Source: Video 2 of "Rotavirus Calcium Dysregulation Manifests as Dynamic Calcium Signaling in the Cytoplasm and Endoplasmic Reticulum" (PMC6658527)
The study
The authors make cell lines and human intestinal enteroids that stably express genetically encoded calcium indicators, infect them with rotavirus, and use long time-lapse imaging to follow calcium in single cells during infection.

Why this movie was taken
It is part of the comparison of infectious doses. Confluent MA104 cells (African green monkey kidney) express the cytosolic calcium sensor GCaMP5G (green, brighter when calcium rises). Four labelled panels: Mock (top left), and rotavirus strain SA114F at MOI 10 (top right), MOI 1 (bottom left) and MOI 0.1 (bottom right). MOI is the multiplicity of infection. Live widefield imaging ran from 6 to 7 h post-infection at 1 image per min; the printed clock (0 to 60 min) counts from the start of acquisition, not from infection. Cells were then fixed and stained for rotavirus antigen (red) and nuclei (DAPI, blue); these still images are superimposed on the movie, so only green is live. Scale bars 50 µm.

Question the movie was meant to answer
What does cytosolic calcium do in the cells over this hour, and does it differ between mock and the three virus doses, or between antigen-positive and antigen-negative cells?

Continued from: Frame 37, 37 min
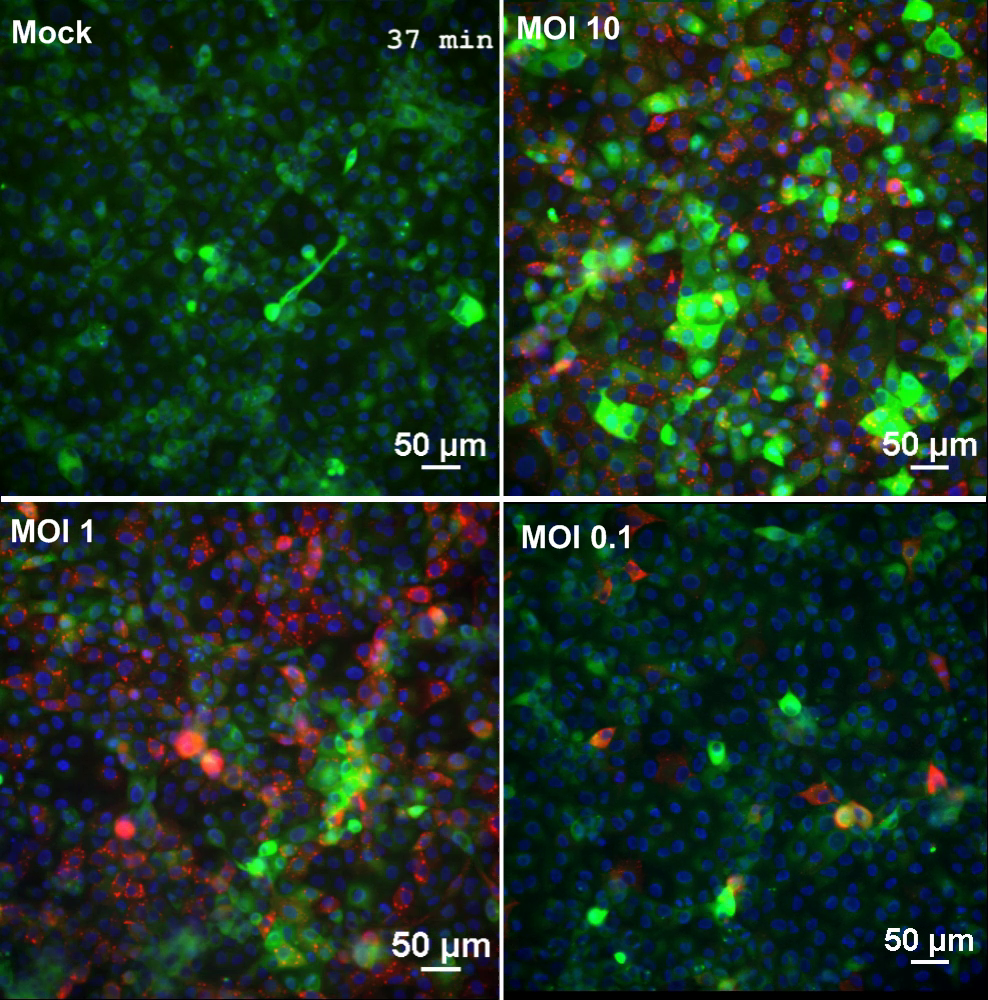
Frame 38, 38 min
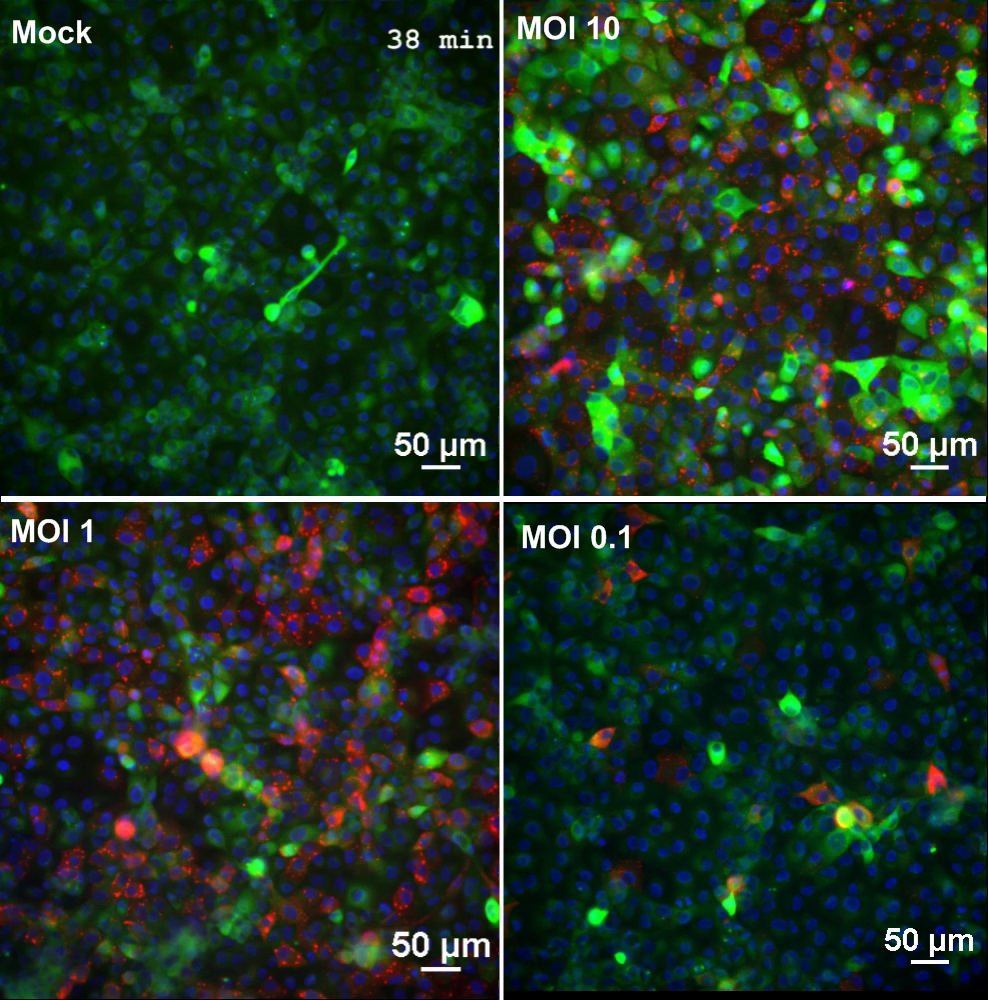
At MOI 0.1, an infected cell fires again and its neighbours respond with it, so both remain excitable seven minutes after their last shared burst. One cell of the antigen-positive pair rises sharply while its partner changes little, and several adjoining, mostly antigen-negative cells brighten more weakly. A released messenger such as ADP fits this stronger central rise, though the order within the minute is unresolved. Elsewhere, the cell that flashed at 37 is back at baseline without recruiting a wider group, while the cell it touches is still held high.

At MOI 1, the group right of centre clears within a minute. Both rounded antigen-positive cells rise modestly as a short chain of neighbours and a few cells on their other side brighten, consistent with signalling from this infected site, but simultaneous onset leaves the sender unknown.

At MOI 10, the large central group resets almost completely. Toward the lower right, activity moves from some cells to broad adjoining ones, while upper-left and right-edge groups fire. Such desynchronised pulses suggest many overlapping sources. Mock remains steady.

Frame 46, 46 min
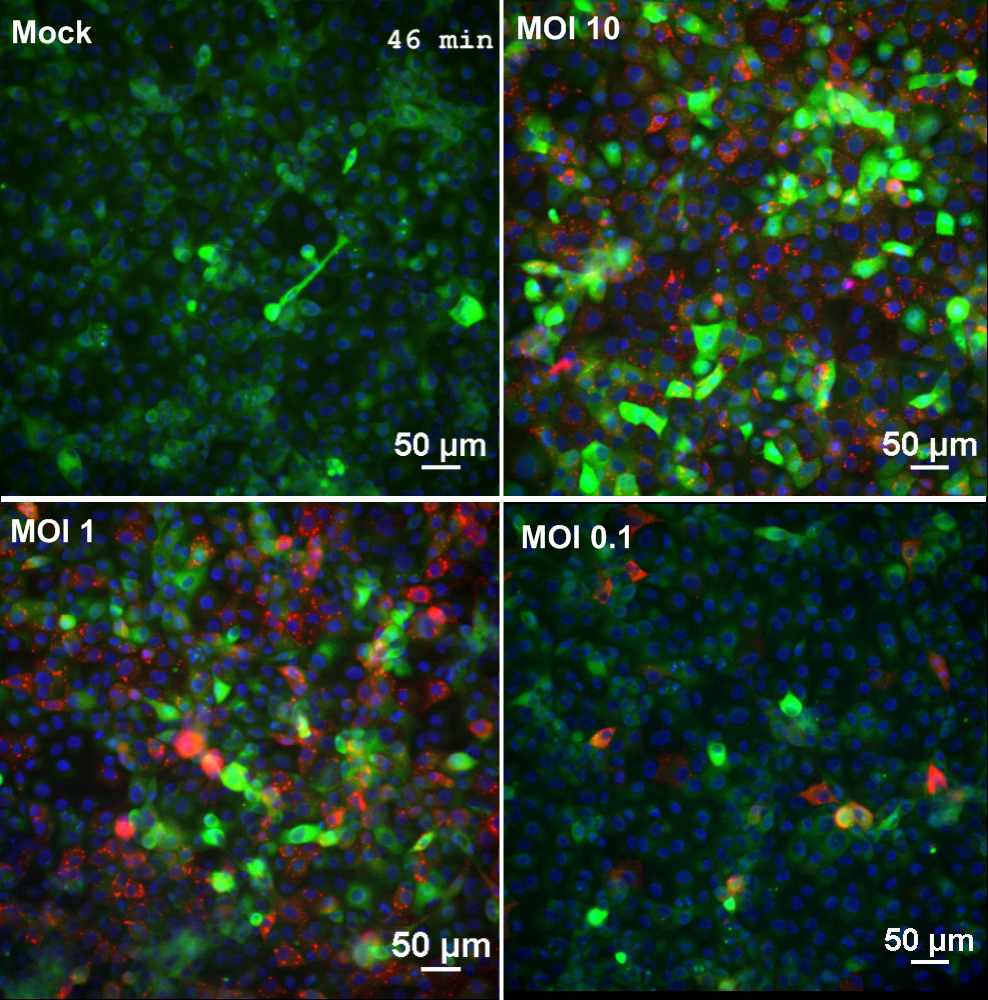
At MOI 0.1, an infected cell rises ahead of its neighbours, strengthening the case that it is the sender. After the burst at 38 min, the adjoining, mostly antigen-negative cells return close to baseline by 39, while one cell of the antigen-positive pair stays raised through 41. The pair and those neighbours then fire strongly together at 42 and fade by 43, so both recover within four minutes. Viral leak probably keeps the infected cell elevated, with messenger release, perhaps ADP, recruiting the others.

At MOI 1, both rounded antigen-positive cells pulse sharply at 41 and clear by 42 as groups beyond them fire. One of them pulses again at 44, and cells just below fire at 46 when both rounded cells are low. Those cells may answer another source or a pulse missed between images.

At MOI 10, a cell below the centre fires at 42, resets, and fires again at 46 with different neighbours, so even heavily infected monolayers keep refilling. The elongated cell near it, which pulsed on and off earlier, rises at 44 and has not come down by 46, so its calcium is staying high. Mock remains steady.

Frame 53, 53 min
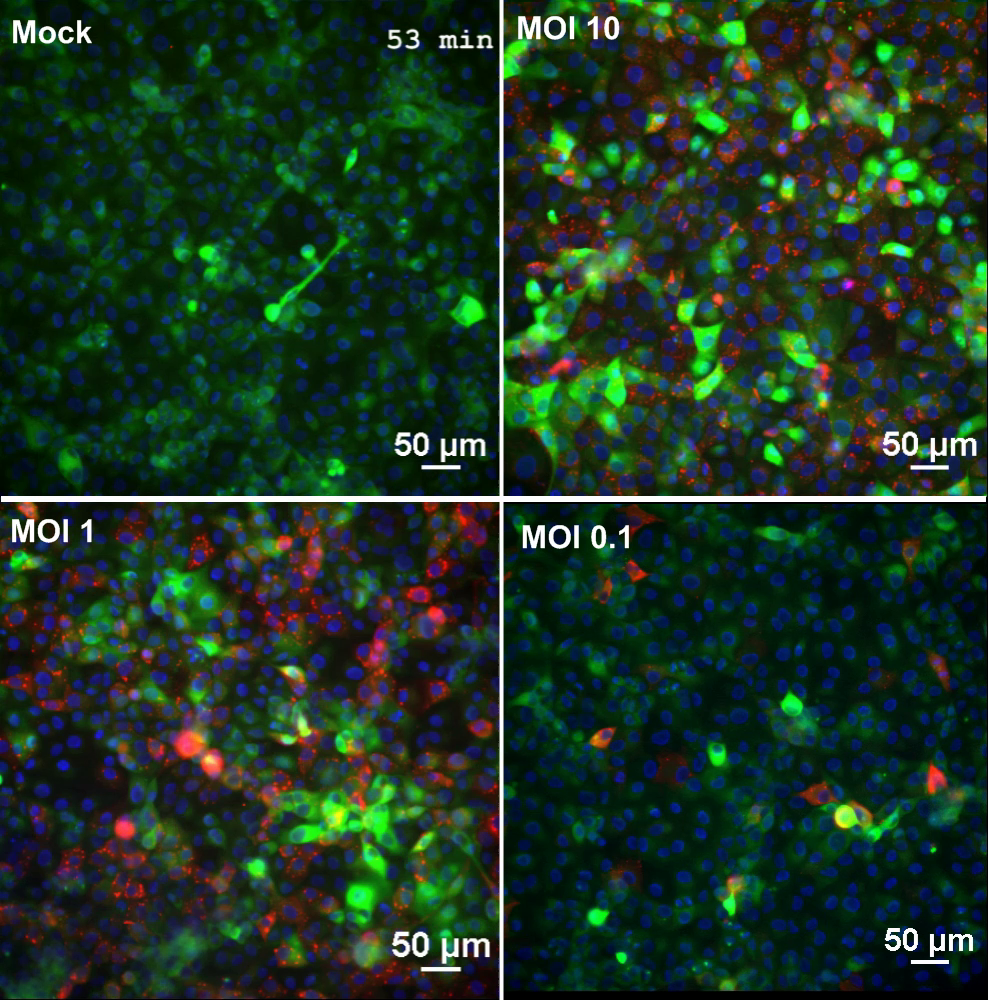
Infected sites are recruiting the same neighbours again within minutes, so responding cells recover fast enough to join successive bursts. At MOI 1, dozens of cells to the lower right of centre, with mixed antigen, fire at 48 min and clear by 49. A smaller group there is bright at 52, and a much wider set, mostly the same cells, fires by 53, the growth expected of a spreading messenger such as ADP. The two rounded antigen-positive cells pulse on their own schedules, one at 47 and 49, the other from 48 to 50. They lie some 200 µm from the burst, so a nearer source is more likely, though a contribution is possible.

At MOI 0.1, one cell of the antigen-positive pair rises strongly by 53 while its partner barely changes and adjoining cells brighten modestly. The pair's cells therefore control calcium separately, despite contact. The strongly antigen-positive cell flickers at 48 almost alone.

At MOI 10, the cell below the centre resets by 47 and refires at 53, just after the cell above it, consistent with local relay. Cells of the left-hand cluster fire at 47, around 50 and at 52, clearing in between. Mock remains steady.

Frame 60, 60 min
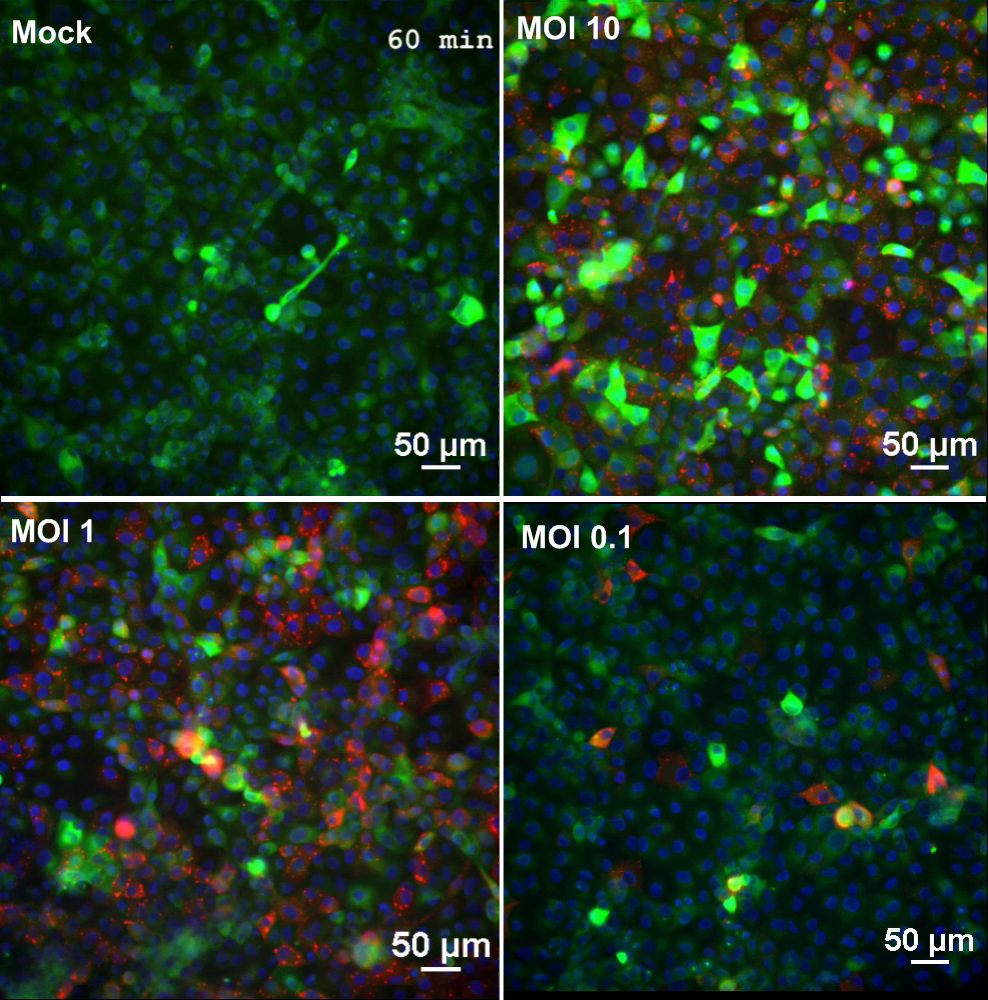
Infected cells are still refilling and firing at 7 h post-infection, so in most of them calcium handling is disturbed but not exhausted. At MOI 10, the cell below the centre is bright at 53, 55, 56, 58 and 60 min and dim between, resetting every one to two minutes. Its elongated neighbour, a pulsing cell until 44, stays bright throughout, so its calcium is now sustained. Groups around them change each minute.

At MOI 1, the wide lower-right burst clears by 54 min, and a few quieter minutes follow before a long band fires at 58 and clears by 59. One rounded antigen-positive cell is already high by 58 and peaks at 59; its partner and a short chain of neighbours rise only at 60, an order that fits outward signalling from it.

At MOI 0.1, one cell of the antigen-positive pair fades, refires at 57 and 59 and fades again by 60 with little recruitment, so not every infected-cell pulse spreads. Another antigen-positive cell rises beside a brightening neighbour, while the cell held high since 15 min has still not recovered.

Mock pulses in about 1% of cells at most all hour. Virus dose therefore mainly raises how many cells pulse and how often, probably through NSP4 leak plus intercellular signalling.

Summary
Rotavirus-infected MA104 monolayers raise cytosolic calcium mainly in repeated, discrete pulses between 6 and 7 h post-infection, with no steady climb in the monolayer as a whole. Other work shows that NSP4 leaks calcium from the ER and opens store-operated entry (PMC5335360); pumps probably clear each pulse and refilling permits the next. In the paper's faster movie of what looks like the same MOI 10 field, pulses typically last about 12 s at half height, so one image per minute sees perhaps a third of them. At MOI 10 the set of firing cells changes every minute, and one cell fires at 53, 55, 56, 58 and 60 min. At MOI 1, groups of up to dozens of cells fire and reset, for example at 12, 30, 48 and 53 min. At MOI 0.1 the monolayer is mostly quiet, but an infected cell that fires at 12 min becomes the centre of a wave reaching nearly 80 mostly antigen-negative cells, about 200 µm out, at 16 min; about 40 respond around another site at 31. A messenger such as ADP probably recruits them. A minority of cells switch from pulsing to sustained high calcium. Mock cells stay steady.

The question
The movie answers the dose question clearly, though from one field per condition. Over the hour about 1% of mock cells show any pulse, against about 35% at MOI 0.1, 90% at MOI 1 and 96% at MOI 10; pulses per cell average about 0.01, 0.8, 5.5 and 10. The frames at 10, 24, 32 and 60 min show this best.

The antigen question is answered partly. At MOI 0.1, clearly antigen-positive cells average about two pulses against about 0.6 in antigen-negative cells; at MOI 1 strongly stained cells pulse about 7 times against 4; at MOI 10 the difference nearly disappears. Yet several strongly stained MOI 0.1 cells never fire, and waves make antigen-negative cells fire too. Antigen was stained only after the hour, sensor expression varies and bright cells saturate, so pulse size cannot be compared.

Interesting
First, at MOI 0.1 calcium spreads around antigen-positive cells into mostly antigen-negative neighbours (16, 30, 31 and 42 min). Infection may thus alter uninfected cells. I am fairly confident of the spread; the messenger is not shown here, but other work identifies ADP acting on P2Y1 (PMC10790754). P2Y1 blockers, apyrase or gap-junction inhibitors, imaged every second or so, would test it here.

Second, some cells fail to recover. At MOI 0.1 a cell touching an infected one rises at 15 min and stays high to 60; one cell of the antigen-positive pair stays raised at 39–41 min; at MOI 10 an elongated cell pulses, then stays high from 44, and about 5% of cells end the hour held high. Viral leak may outrun the pumps, or these cells may be dying. Confidence is moderate for the observation and low for the cause. ER calcium imaging and a viability marker, with and without NSP4 knockdown, would test this.

Third, infected cells do not always lead or recruit: at MOI 0.1 a neighbour fires at 7 min before the antigen-positive cell rises at 8; at MOI 1 a rounded antigen-positive cell rises at 31, after the burst at 30; and at 57 min an MOI 0.1 cell fires with little recruitment. Recruitment may need enough messenger or ready neighbours. Confidence is moderate, since pulses between images are missed; fast imaging with an extracellular ATP or ADP sensor would test it.

